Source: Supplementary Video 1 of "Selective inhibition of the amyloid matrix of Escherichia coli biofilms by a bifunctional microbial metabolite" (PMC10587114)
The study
The authors grow Escherichia coli macrocolony biofilms next to macrocolonies of other microorganisms on agar, to look for effects of one neighbour on the other's extracellular matrix. E. coli W3110 makes curli amyloid fibres as its only biofilm matrix component.

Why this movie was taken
It is a time-lapse of one pairwise interaction, E. coli W3110 with wild-type Bacillus subtilis NCIB 3610, on salt-free LB agar containing Congo Red, an amyloid dye. In W3110 grown alone, red staining and concentric rings are the readout for curli. The methods give 5 µl spots set 1.5 cm apart and growth at 28 °C. The colonies are not labelled; from the paper's descriptions, the left one is taken to be E. coli and the right one B. subtilis. The printed clock (h:m:s) runs from 06:00:00 to 84:20:00; its zero is presumably inoculation, but this is not stated. Scale bar 5 mm.

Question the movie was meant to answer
How do the two colonies grow side by side, and do the shape and Congo Red staining of the E. coli colony differ with position relative to its neighbour?

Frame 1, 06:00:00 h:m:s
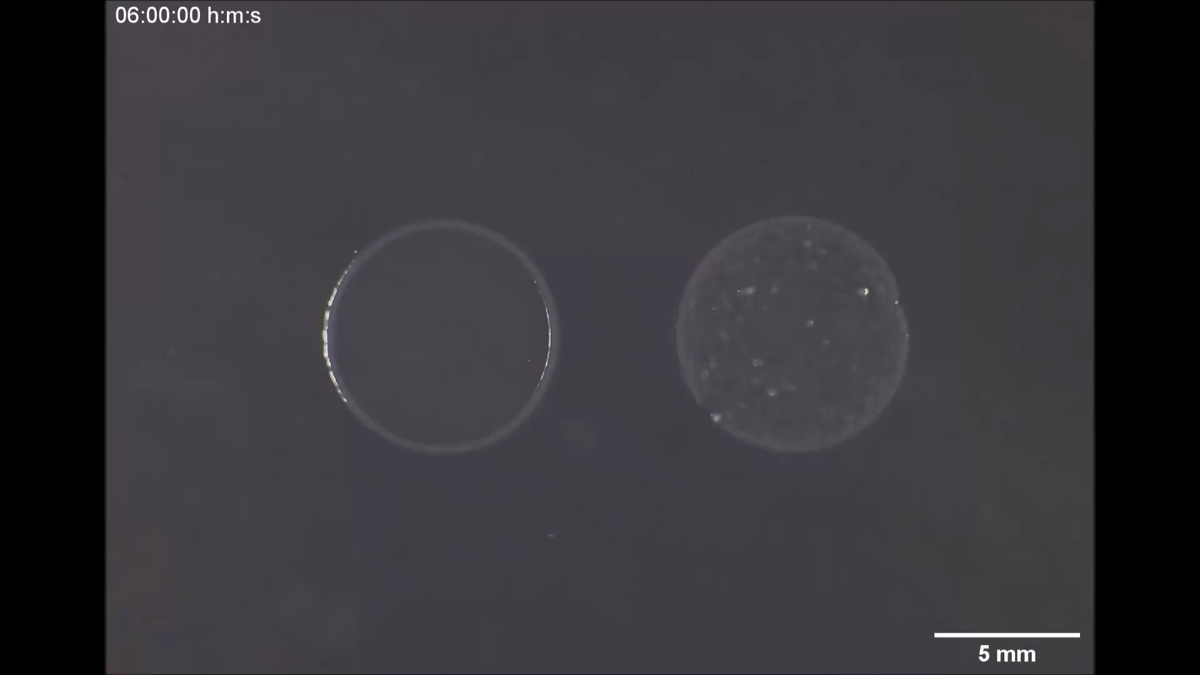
Two bacterial populations are beginning to build neighbouring macrocolonies on the same agar, each still confined to the roughly 8 mm footprint of its inoculum, with about 4 mm of bare agar between them.

In E. coli, other work shows that cells running short of nutrients use RpoS and CsgD to switch on curli genes. They secrete CsgA, which polymerises on the surface nucleator CsgB into amyloid fibres that bind Congo Red. W3110 makes no cellulose, so curli alone must hold its biofilm together. B. subtilis NCIB 3610 builds its own matrix of exopolysaccharide, TasA fibres and the BslA coat, and secretes surfactin and antibiotics that can diffuse through agar. The experiment asks whether such a neighbour changes E. coli growth or curli production locally, with E. coli's far side as an internal comparison.

At 6 h, E. coli forms a thin, even lawn with a denser rim, probably where cells collected as the drop dried. B. subtilis is already patchy, with scattered clumps that may be chained or aggregated cells carried over in the inoculum or early microcolonies. Neither colony shows distinct Congo Red staining, so curli has not detectably accumulated. Both outlines remain nearly circular, with no sign yet of a response to the neighbour.

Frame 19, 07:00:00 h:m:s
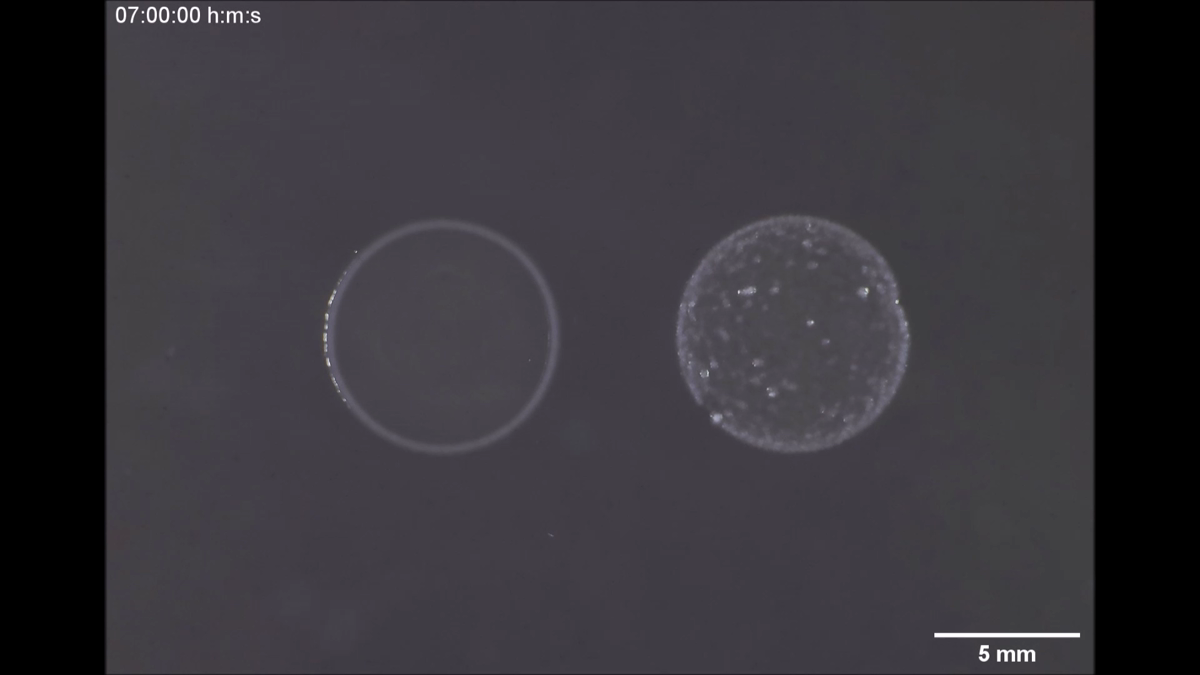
Both populations are gaining biomass within their original footprints rather than spreading, and B. subtilis changes faster. Its clumps stay in place while they brighten, and fainter ones come into view between them, giving a granular lawn with a dense, beaded margin by 7 h. The brightening is gradual and clearest from about 06:30, as expected if cells divide in place: in rich medium near 28 °C, an hour probably allows one or two doublings. The fixed positions favour growing aggregates or microcolonies over swimming cells. B. subtilis often grows as non-motile chains held by matrix, but light scatter cannot separate new cells from matrix here.

E. coli thickens more evenly. Its rim becomes denser around the whole circumference, consistent with growth from the extra cells left there by drying, while the interior remains a thin, smooth film. The rim facing B. subtilis densifies much like the far side, and no distinct Congo Red staining appears, so neither growth inhibition nor a local curli response is detectable yet.

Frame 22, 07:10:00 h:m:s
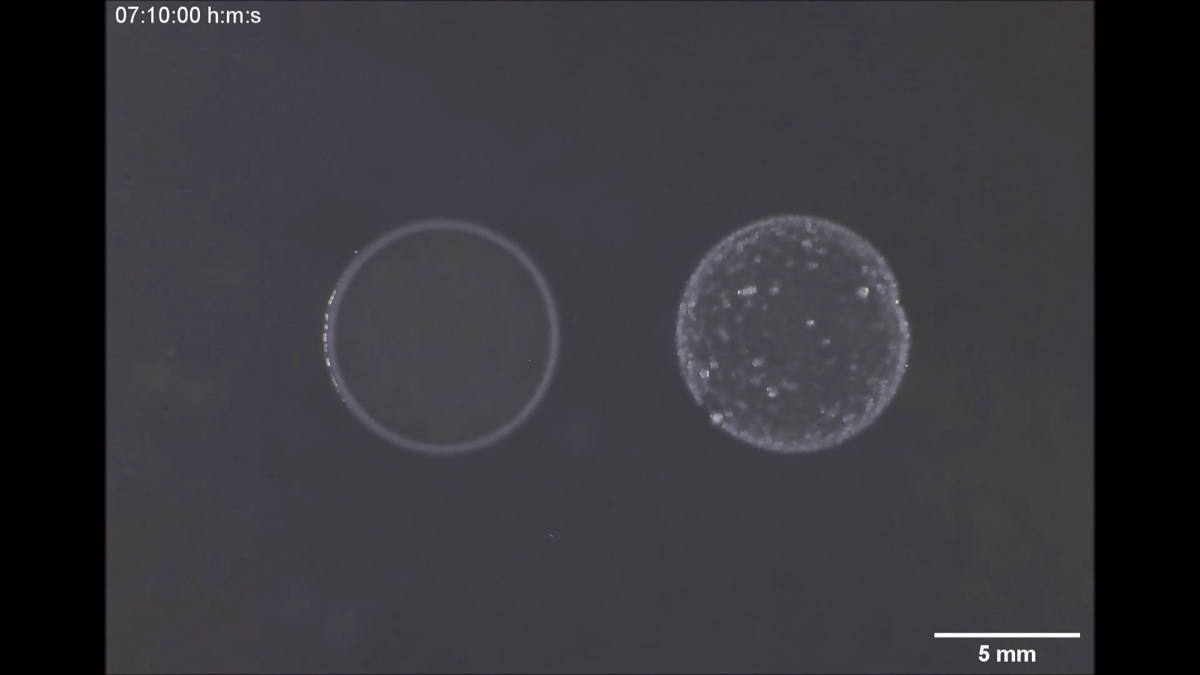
Both populations continue the same in-place growth, with only a slight gain in ten minutes, probably less than one doubling at 28 °C. In B. subtilis, the beaded margin and the fainter clumps just inside it become marginally denser, while every prominent clump keeps its position. That continuity supports growth of anchored aggregates or chains, since swimming or swarming cells would have blurred or rearranged the pattern. Cells remain sparser in the middle of the colony than at its edge, so B. subtilis, like E. coli, probably started with extra cells left at the rim as the drop dried.

E. coli shows no clear change: its dense rim still encloses a thin, smooth film, without distinct Congo Red staining. Neither colony has advanced into the bare agar between them, and E. coli's near and far sides still show no convincing difference in growth. Signals or antibiotics could already be diffusing through the agar, but no response is visible.

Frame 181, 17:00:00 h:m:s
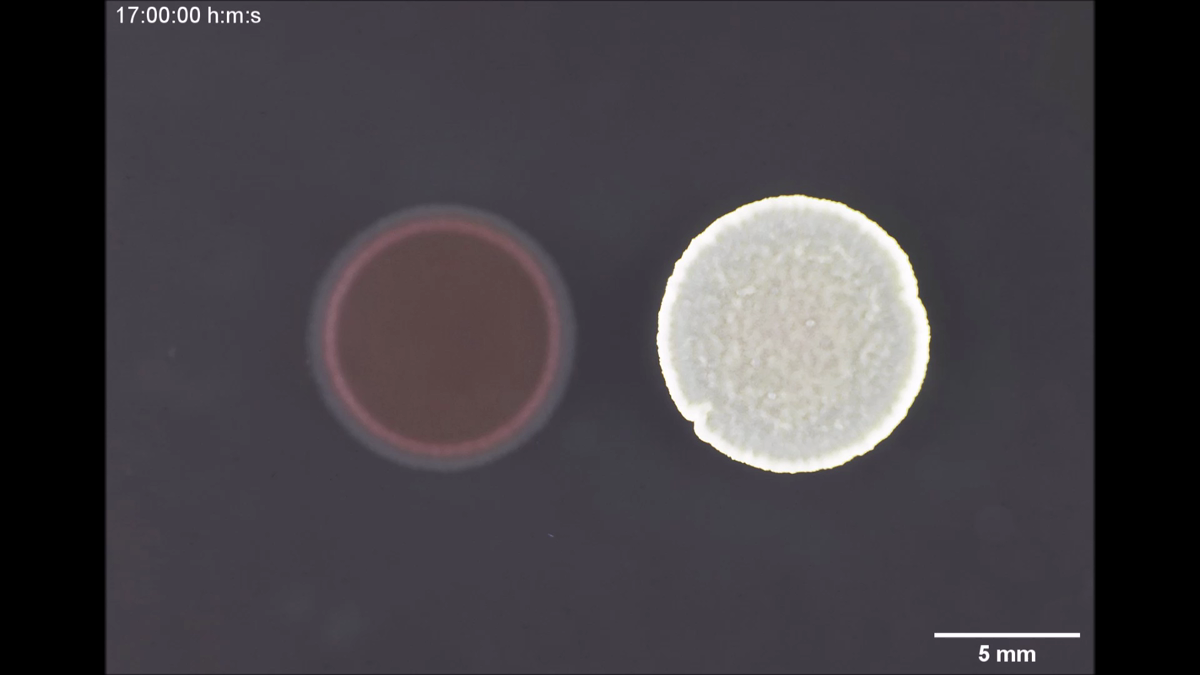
E. coli has begun building its curli matrix, while both colonies have moved from filling their footprints to slow outward growth. Congo Red staining first appears across the thin interior of E. coli's footprint, from about 12:30, and the denser old rim follows roughly half an hour to an hour later; by 17:00 both are about equally stained, with the thick rim showing most strongly. The outgrowth of about 0.5 mm beyond it remains pale. Cell density alone therefore does not set the order. Probably, cells inside the footprint exhaust the agar beneath them first, activating RpoS, CsgD and curli genes, while rim cells still draw on fresh agar outside and edge cells are still growing. Staining and outgrowth look similar on the near and far sides, so no local response to B. subtilis is evident.

B. subtilis merges its clumps into a continuous lawn by about 10:30 and becomes opaque by 12:00. Its interior then develops a fine, mottled relief, probably early wrinkling as matrix-bound cells crowd and buckle. Its thick margin advances only about 0.7 mm in ten hours, with edge notches persisting, which argues against swarming. Roughly 2.9 mm of bare agar remains, so any interaction would have to act through diffusion or nutrient competition.

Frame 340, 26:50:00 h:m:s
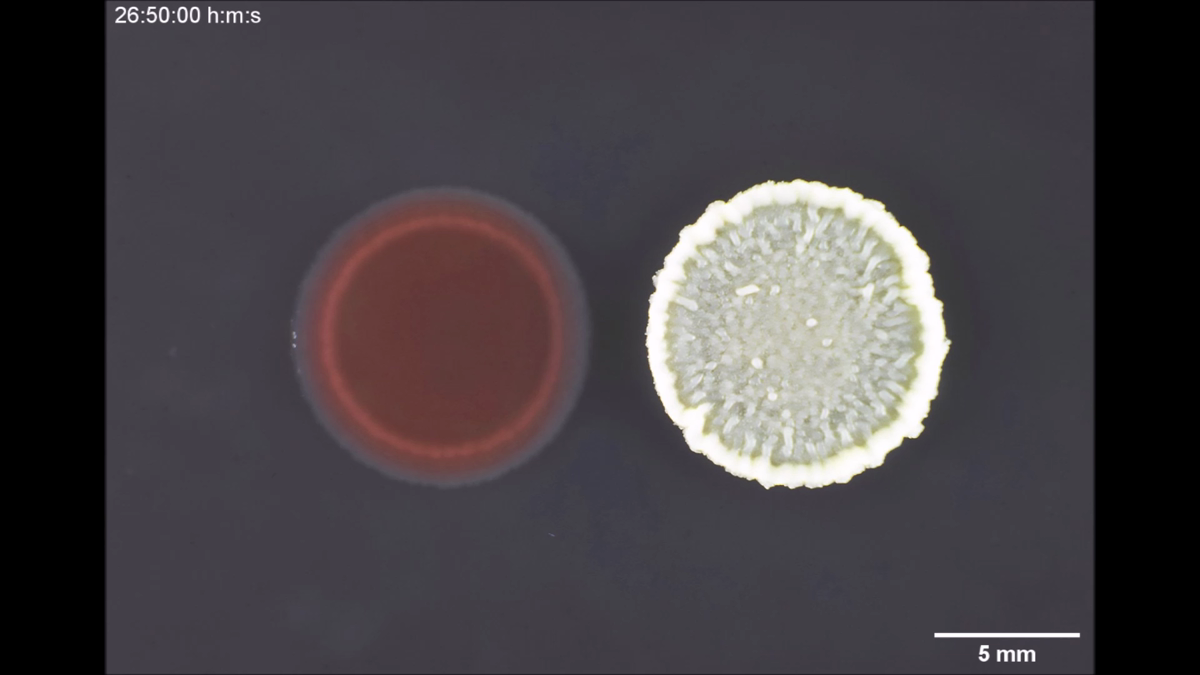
E. coli extends its curli matrix outward behind a growing edge, with a first hint that its two sides differ. Congo Red deepens across the old footprint, and from about 20 h it spreads into the previously pale outgrowth while the outermost cells stay pale. The colony radius has increased by about 0.6 mm on every side, so cells that were at the edge at 17 h are now staining as newer cells advance beyond them. This supports curli production following age and local nutrient depletion. Since 20 h, however, the staining front has advanced nearly 0.5 mm on the far side and flanks but about 0.35 mm toward B. subtilis, leaving a facing pale margin of about 0.5 mm against about 0.3 mm elsewhere. With outward growth still equal, curli accumulation may be the more sensitive process, but the difference is small enough that uneven lighting could contribute.

B. subtilis folds into radial ridges just inside its thick margin, most clearly after 23:30, while its centre stays granular. Probably, matrix-bound cells keep growing while held to the agar, and the crowded sheet buckles; in B. subtilis, local cell death can also help focus wrinkles. The margin becomes scalloped and one deep notch nearly closes. Its near edge advances about 0.37 mm against 0.5 to 0.55 mm elsewhere, possibly from nutrient competition. About 2 mm of bare agar remains.

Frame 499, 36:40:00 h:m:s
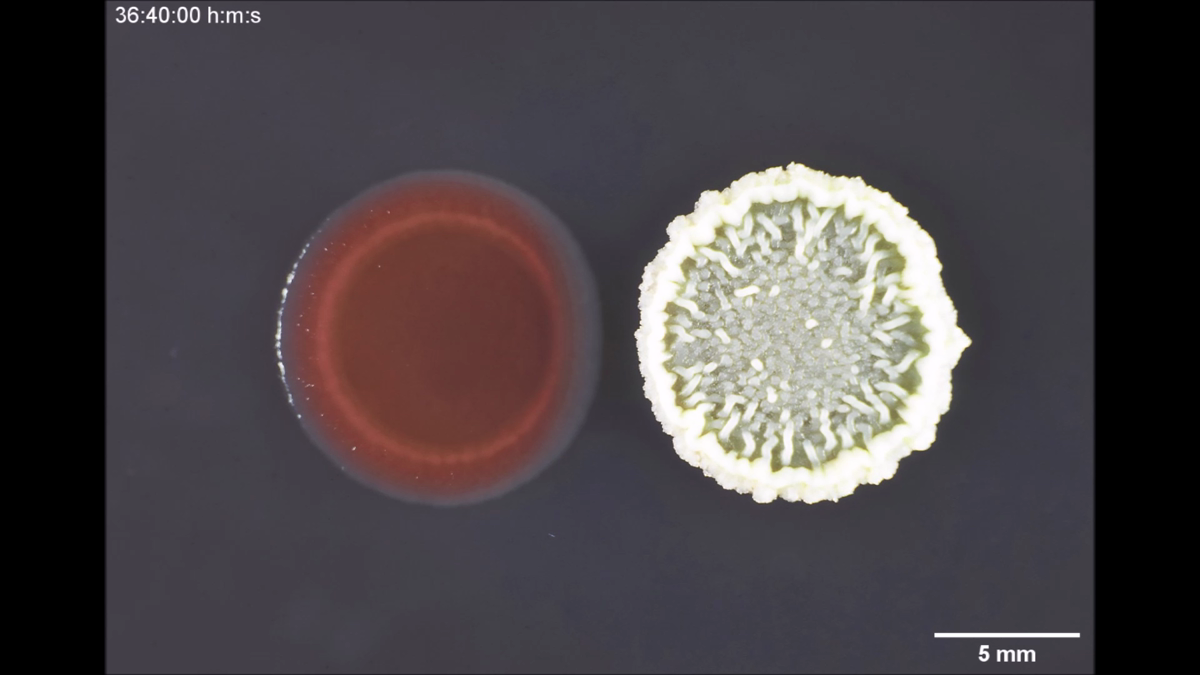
E. coli's two sides now diverge clearly, in curli before growth. By about 30 h the staining front lags on the side facing B. subtilis, while its edge there trails the others by less than 0.1 mm. Over the whole interval, staining advances 0.6 to 0.7 mm behind the far edge and flanks but only about 0.2 mm on the near side, leaving a pale band of about 1 mm just beyond the old rim. Growth separates as well: the far edge and flanks advance about 0.6 to 0.65 mm, but the facing edge only about 0.4 mm. B. subtilis also advances less on its facing side, about 0.35 mm against 0.5 mm, so competition for nutrients in the narrowing 1.2 mm gap probably slows both. Starvation alone would be expected to promote curli, however, so a pale edge that stops staining before it clearly slows hints at something diffusing from B. subtilis that limits curli production or assembly. A thinner near-side outgrowth could also look paler.

B. subtilis keeps buckling: existing radial ridges lengthen and sharpen in place, the centre resolves into packed small folds, and the margin roughens, consistent with continued growth in a matrix-bound sheet.

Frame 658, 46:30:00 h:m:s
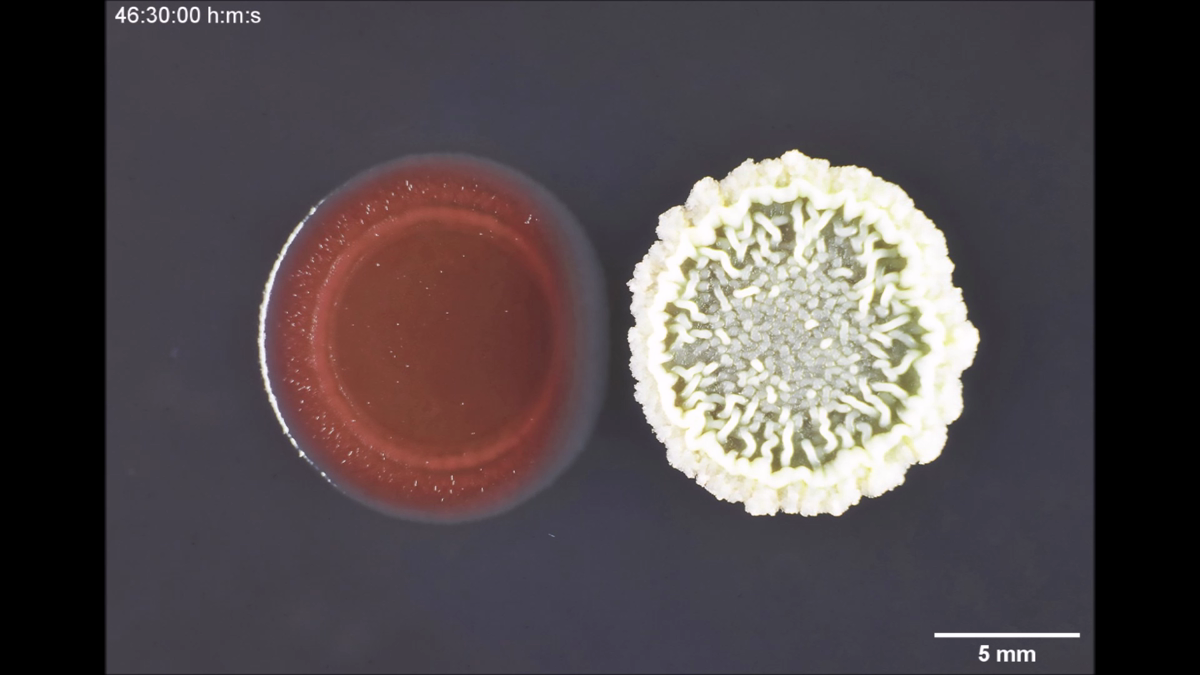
E. coli's response to its neighbour is now clear: it keeps building curli on the far side and flanks, while its cells facing B. subtilis still accumulate little. The far edge and flanks each advance nearly 0.6 mm, with Congo Red staining following close behind, whereas the near edge gains only about 0.2 mm. Its pale zone widens slightly to about 1.3 mm and tapers around the colony as a crescent centred on B. subtilis. That geometry fits a diffusible influence. Because much of this zone is hours old yet still unstained, simple youth is an unlikely explanation; inhibited curli expression, blocked fibre assembly or thin growth remain possible. Fine glints multiply over the stained outgrowth but hardly on the facing side, probably reflecting a rougher surface where matrix accumulates.

B. subtilis keeps its interior ridges in place while its margin thickens into frilled lobes, so growth is now mainly peripheral. Its facing edge gains about 0.25 mm, against roughly 0.4 mm on the flanks. With about 0.75 mm of bare agar left, the colonies still interact without contact.

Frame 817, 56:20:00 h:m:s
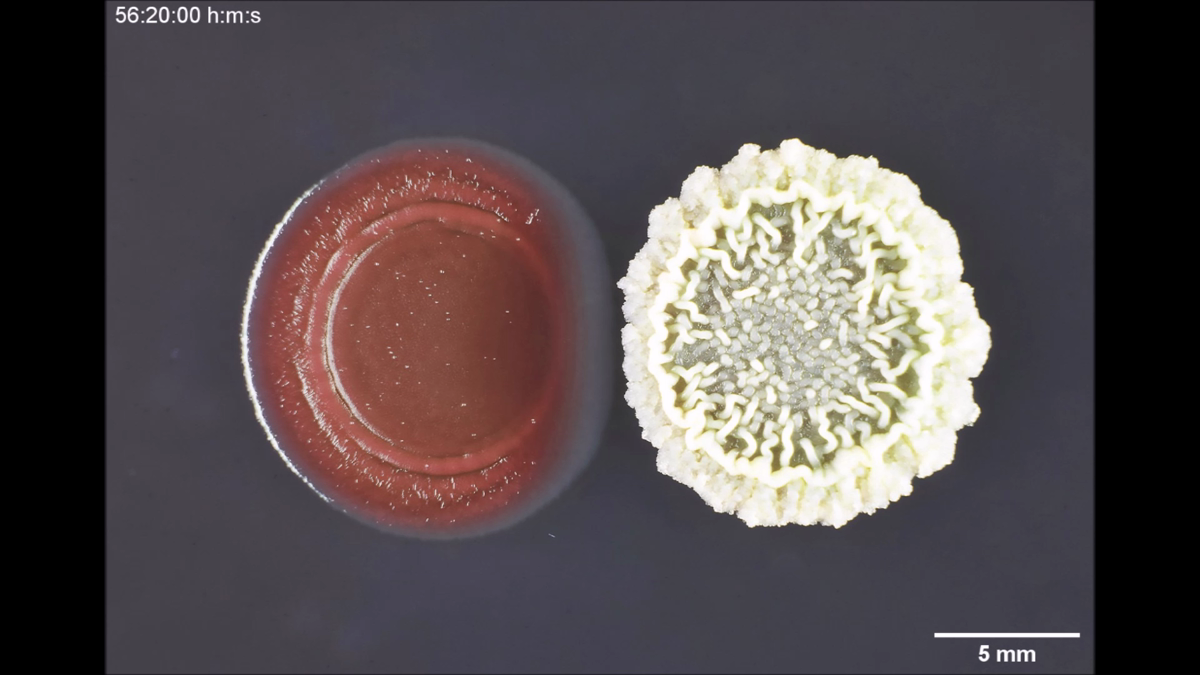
E. coli now turns its curli-rich biofilm into relief. A circular step begins along the inner side of the old rim as a faint broken line at about 47 h and is sharp on the far side by about 49 h. It lengthens toward the flanks, and by 53 to 55 h a second, rougher ring develops just outside it. Probably, cells bound by curli keep growing or swelling and the stiff layer buckles where dense old biofilm meets younger outgrowth; concentric rings are typical of W3110. The rings fade toward B. subtilis even where the old rim is still as deeply stained as elsewhere, so visible curli alone does not predict buckling, although the glancing light shows far-side relief best.

The facing edge has nearly stalled, gaining about 0.1 mm against about 0.6 mm on the far side, which flattens the colony. Its pale crescent remains unstained.

B. subtilis gains roughly 0.4 mm on its free sides but less than 0.3 mm toward E. coli, while its boundary ridge kinks more sharply and its interior folds hold position. Both facing edges are slow, as expected if they share depleted agar, but E. coli's is held back far more, so unequal competition or an inhibitory influence remains possible. About 0.3 mm of bare agar remains.

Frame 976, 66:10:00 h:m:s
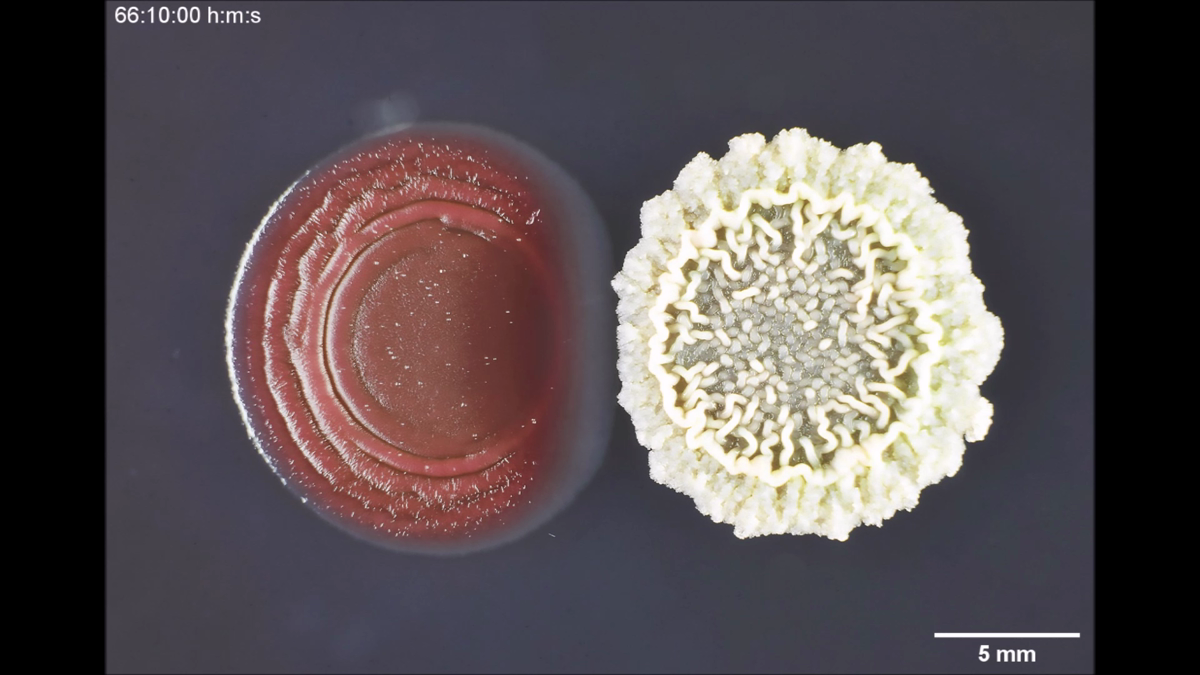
E. coli keeps converting curli-rich growth into relief, and its ring pattern now spreads both ways from the old rim. Outward, the rough second ring sharpens into a continuous ridge, and from about 60 h a third, wavy ridge rises in outgrowth that stained only recently. Inward, a fine circular step appears within the original footprint at about the same time. Each new ring probably marks a zone where enough curli has accumulated for the layer to buckle as it grows. All fade toward B. subtilis.

The far edge gains about 0.6 mm, but the facing edge hardly moves. Its translucent crescent, pale for over 30 h, still lacks Congo Red staining, so delayed curli production looks less likely than lasting inhibition or persistently thin growth. From about 60 h, the stained old rim on the facing side also begins to lose redness and turn darker, while the flanks hold theirs. Curli or bound dye may be declining there, or local chemistry may be changing the dye.

B. subtilis advances about 0.4 mm on its free sides and roughly half that toward E. coli, with interior folds fixed. Its foremost facing lobe reaches E. coli's thin margin between about 62 and 66 h, and the rest of the front nearly closes the gap, without broad overgrowth.

